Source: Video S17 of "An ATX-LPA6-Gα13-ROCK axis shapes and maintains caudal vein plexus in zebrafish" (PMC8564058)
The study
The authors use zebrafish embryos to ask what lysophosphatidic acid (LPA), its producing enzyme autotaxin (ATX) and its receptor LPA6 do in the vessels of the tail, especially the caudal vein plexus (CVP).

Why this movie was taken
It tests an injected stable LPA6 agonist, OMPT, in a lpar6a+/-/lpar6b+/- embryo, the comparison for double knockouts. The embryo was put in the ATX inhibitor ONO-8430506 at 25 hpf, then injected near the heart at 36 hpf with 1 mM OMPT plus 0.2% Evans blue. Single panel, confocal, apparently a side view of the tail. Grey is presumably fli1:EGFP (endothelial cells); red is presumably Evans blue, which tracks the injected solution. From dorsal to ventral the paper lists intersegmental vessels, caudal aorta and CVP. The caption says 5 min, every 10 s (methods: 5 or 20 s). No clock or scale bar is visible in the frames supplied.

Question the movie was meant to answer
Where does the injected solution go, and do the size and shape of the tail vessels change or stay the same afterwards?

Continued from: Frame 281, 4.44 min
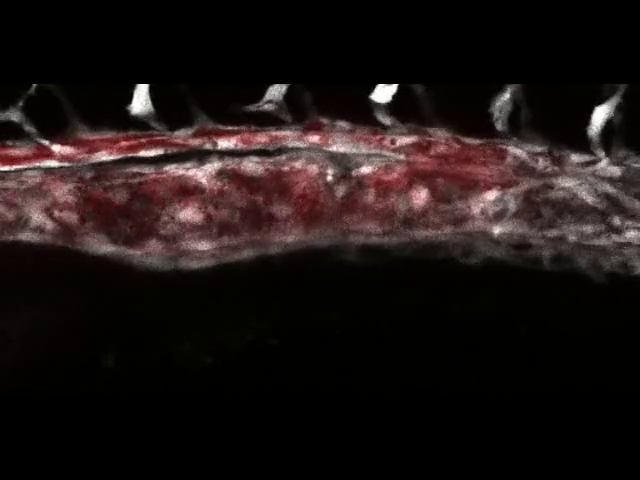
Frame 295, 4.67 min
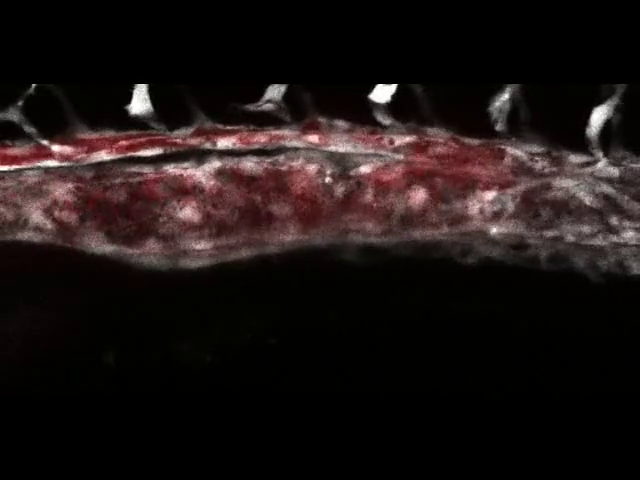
The plexus is holding its contracted form, with almost no inward movement left. The rostral bulge's ventral endothelial margin hardly rises, while the bright mid-bulge cell edges dorsally and the dim space rostral to it gains slightly more hazy fli1 signal, perhaps as crowded walls shift into the optical section. Nothing refills even though the aorta stays open and dyed, so the endothelium is probably still under tension, presumably through Rho and actomyosin; a bed that drained and stayed collapsed would look similar.

The slow headward slide continues in the caudal plexus: its round cell and the bright ventral spot move a little farther than the intersegmental vessels above. This again fits lengthwise shortening of the venous wall or slight ventral bending of the tail, but the difference is small.

Evans blue beneath the dorsal cells is redistributed slightly without a moving front or a ventral halo, giving no sign of restored brisk flow or gross leakage.

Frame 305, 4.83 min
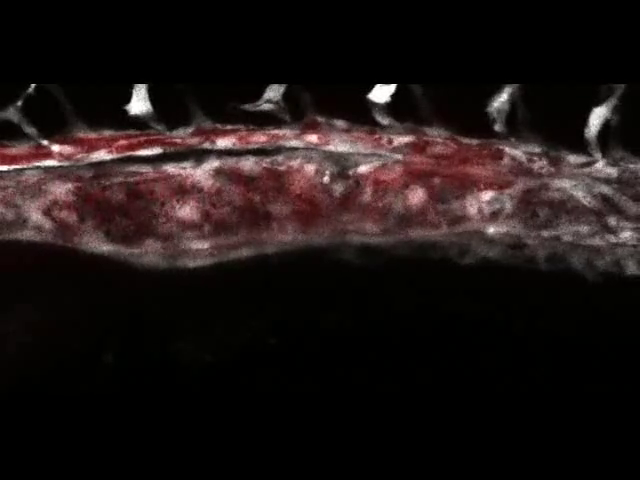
The plexus holds its contracted state to the end of this stretch, several minutes after the agonist arrived, with no refilling or relaxation. The rostral bulge's ventral endothelial margin barely moves, and the caudal CVP stays narrow beneath an open, dyed aorta. Such persistence fits maintained endothelial tension, presumably through Rho and actomyosin, and a stable agonist could keep driving it, although a drained, collapsed bed remains possible. OMPT also activates other LPA receptors, notably LPA3, in other work, so only the double-knockout comparison can assign the response to LPA6.

Caudal tissue keeps sliding slightly headward, but the round cell, the bright ventral spot and the caudalmost intersegmental vessel now move by nearly the same amount. That favours whole-tail movement, so the lengthwise venous shortening I gave more weight gains no support here.

Evans blue shifts only subtly within the bulge, without an advancing front or ventral halo, so brisk flow has not visibly resumed.

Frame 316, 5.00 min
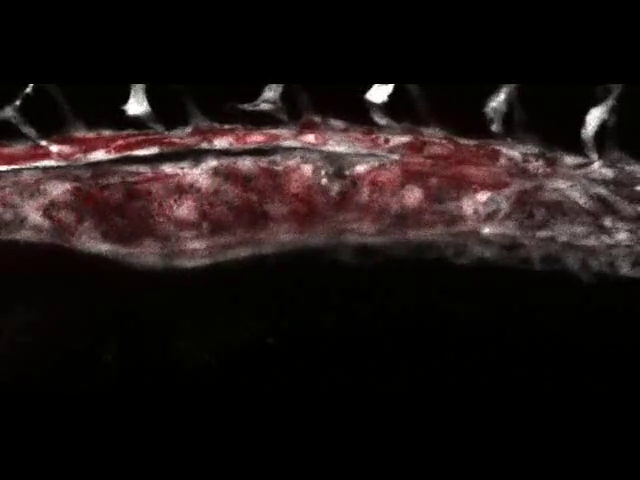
The plexus is holding its contracted form as the recording reaches five minutes. The rostral bulge's ventral endothelial margin shows no clear further rise, the caudal CVP stays narrow, and neither part reopens beneath an aorta that remains open and dyed. The venous endothelium is therefore probably still under Rho–actomyosin tension, with persistent OMPT a plausible drive. A drained, collapsed bed would also stay this shape, since no tension or flow is measured.

Caudal tissue keeps sliding headward as a group. The bright ventral spot perhaps leads the nearby intersegmental vessels slightly, but too little to separate venous shortening from tail bending.

Evans blue stays in the aorta, turn and bulge without a new front or ventral halo. Over the whole movie, solution went from aorta to caudal and then rostral CVP, and the narrowing followed that order. This supports an agonist-driven venous response, but one heterozygous embryo cannot show that it needs LPA6.

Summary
The heart drives blood tailward through the caudal aorta, and the CVP returns it headward. Evans blue, tracking the OMPT solution, fills the aorta at 0.00 min, rounds the caudal turn, enters the caudal CVP by 0.63 min and tints the whole rostral bulge by 1.16 min. The vessels narrow in the same order. The aorta loses about a quarter of its dyed width, mostly by about 0.3 min. The caudal CVP starts at about 0.4 min and has nearly finished by 1.33 min. The rostral bulge begins at about 0.9 min, contracts fastest between 1.1 and 1.6 min as its ventral endothelium draws up and its stacked channels close, then slows. It is nearly still after 3.8 min, with its depth below the aorta cut by nearly half; this is a minimum, since its deepest edge first lay at the limit of the field. The caudal plexus also slides headward, past intersegmental vessels that hardly move before 1.7 min, so the veins probably shorten lengthwise too. Nothing reopens. Such fast, sustained narrowing is probably endothelial contraction through LPA receptors, G12/13, Rho and actomyosin. Blood leaving faster than it enters could contribute; neither tension nor flow was measured. Times assume the labels, about 5.7 s per new image; a true 10 s spacing would nearly double them.

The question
The movie clearly shows where the solution goes and that the tail vessels change. Solution runs from the aorta to the caudal and then the rostral CVP (0.00 to 1.16 min). The plexus changes from a deep sac with broad spaces (0.00 min) to a shallower, still bulging rostral sac (1.33 min), then a compact band (2.48 min) that persists at 3.16 and 5.00 min. The aorta narrows less, by about a third overall, and the intersegmental vessels keep their form while shifting with the tail. The cause is answered only partly. In another injection movie of this paper (mmc19, condition unconfirmed here), a similar bulge fills with much brighter dye, yet its aorta keeps its width and its bulge loses only about a fifth, slowly and mostly late. Dye filling alone therefore need not cause the fast collapse, though slow emptying may add to it. This embryo cannot separate LPA6 from other LPA receptors, such as LPA3, which OMPT also activates (PMC12071260); matched double-knockout and vehicle injections are needed.

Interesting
1. The aorta narrows first but by less, about a third against nearly half for the bulge's depth. Venous endothelium may carry more receptor, or its wall may be softer and at lower pressure. The order is clear, the cause uncertain. Test with vessel-specific receptor expression, an endothelial Rho sensor, and ROCK inhibition.

2. Dye stays in the compressed bulge, uneven and speckled by 5.00 min, while the turn and caudal CVP lose most of theirs after about 0.7 min. This could be stagnant lumen, or uptake by venous scavenger endothelium, which collects blood-borne particles in zebrafish caudal vein (PMC9665412). Confidence is low. Test with labelled red cells for flow, and an inert dextran with endosome markers.

3. A dye-free strip between the aortic floor and the plexus roof is outlined by about 1 min, then becomes darker and somewhat wider by 2.48 min and persists. A similar strip is present in two other movies without strong contraction (mmc16, mmc19), so it is probably a normal tissue space that filling of the plexus reveals. The contracting plexus may widen it by pulling away from the aorta, but a focus shift could also darken it. Test with fast z-stacks and a matrix or stromal marker.

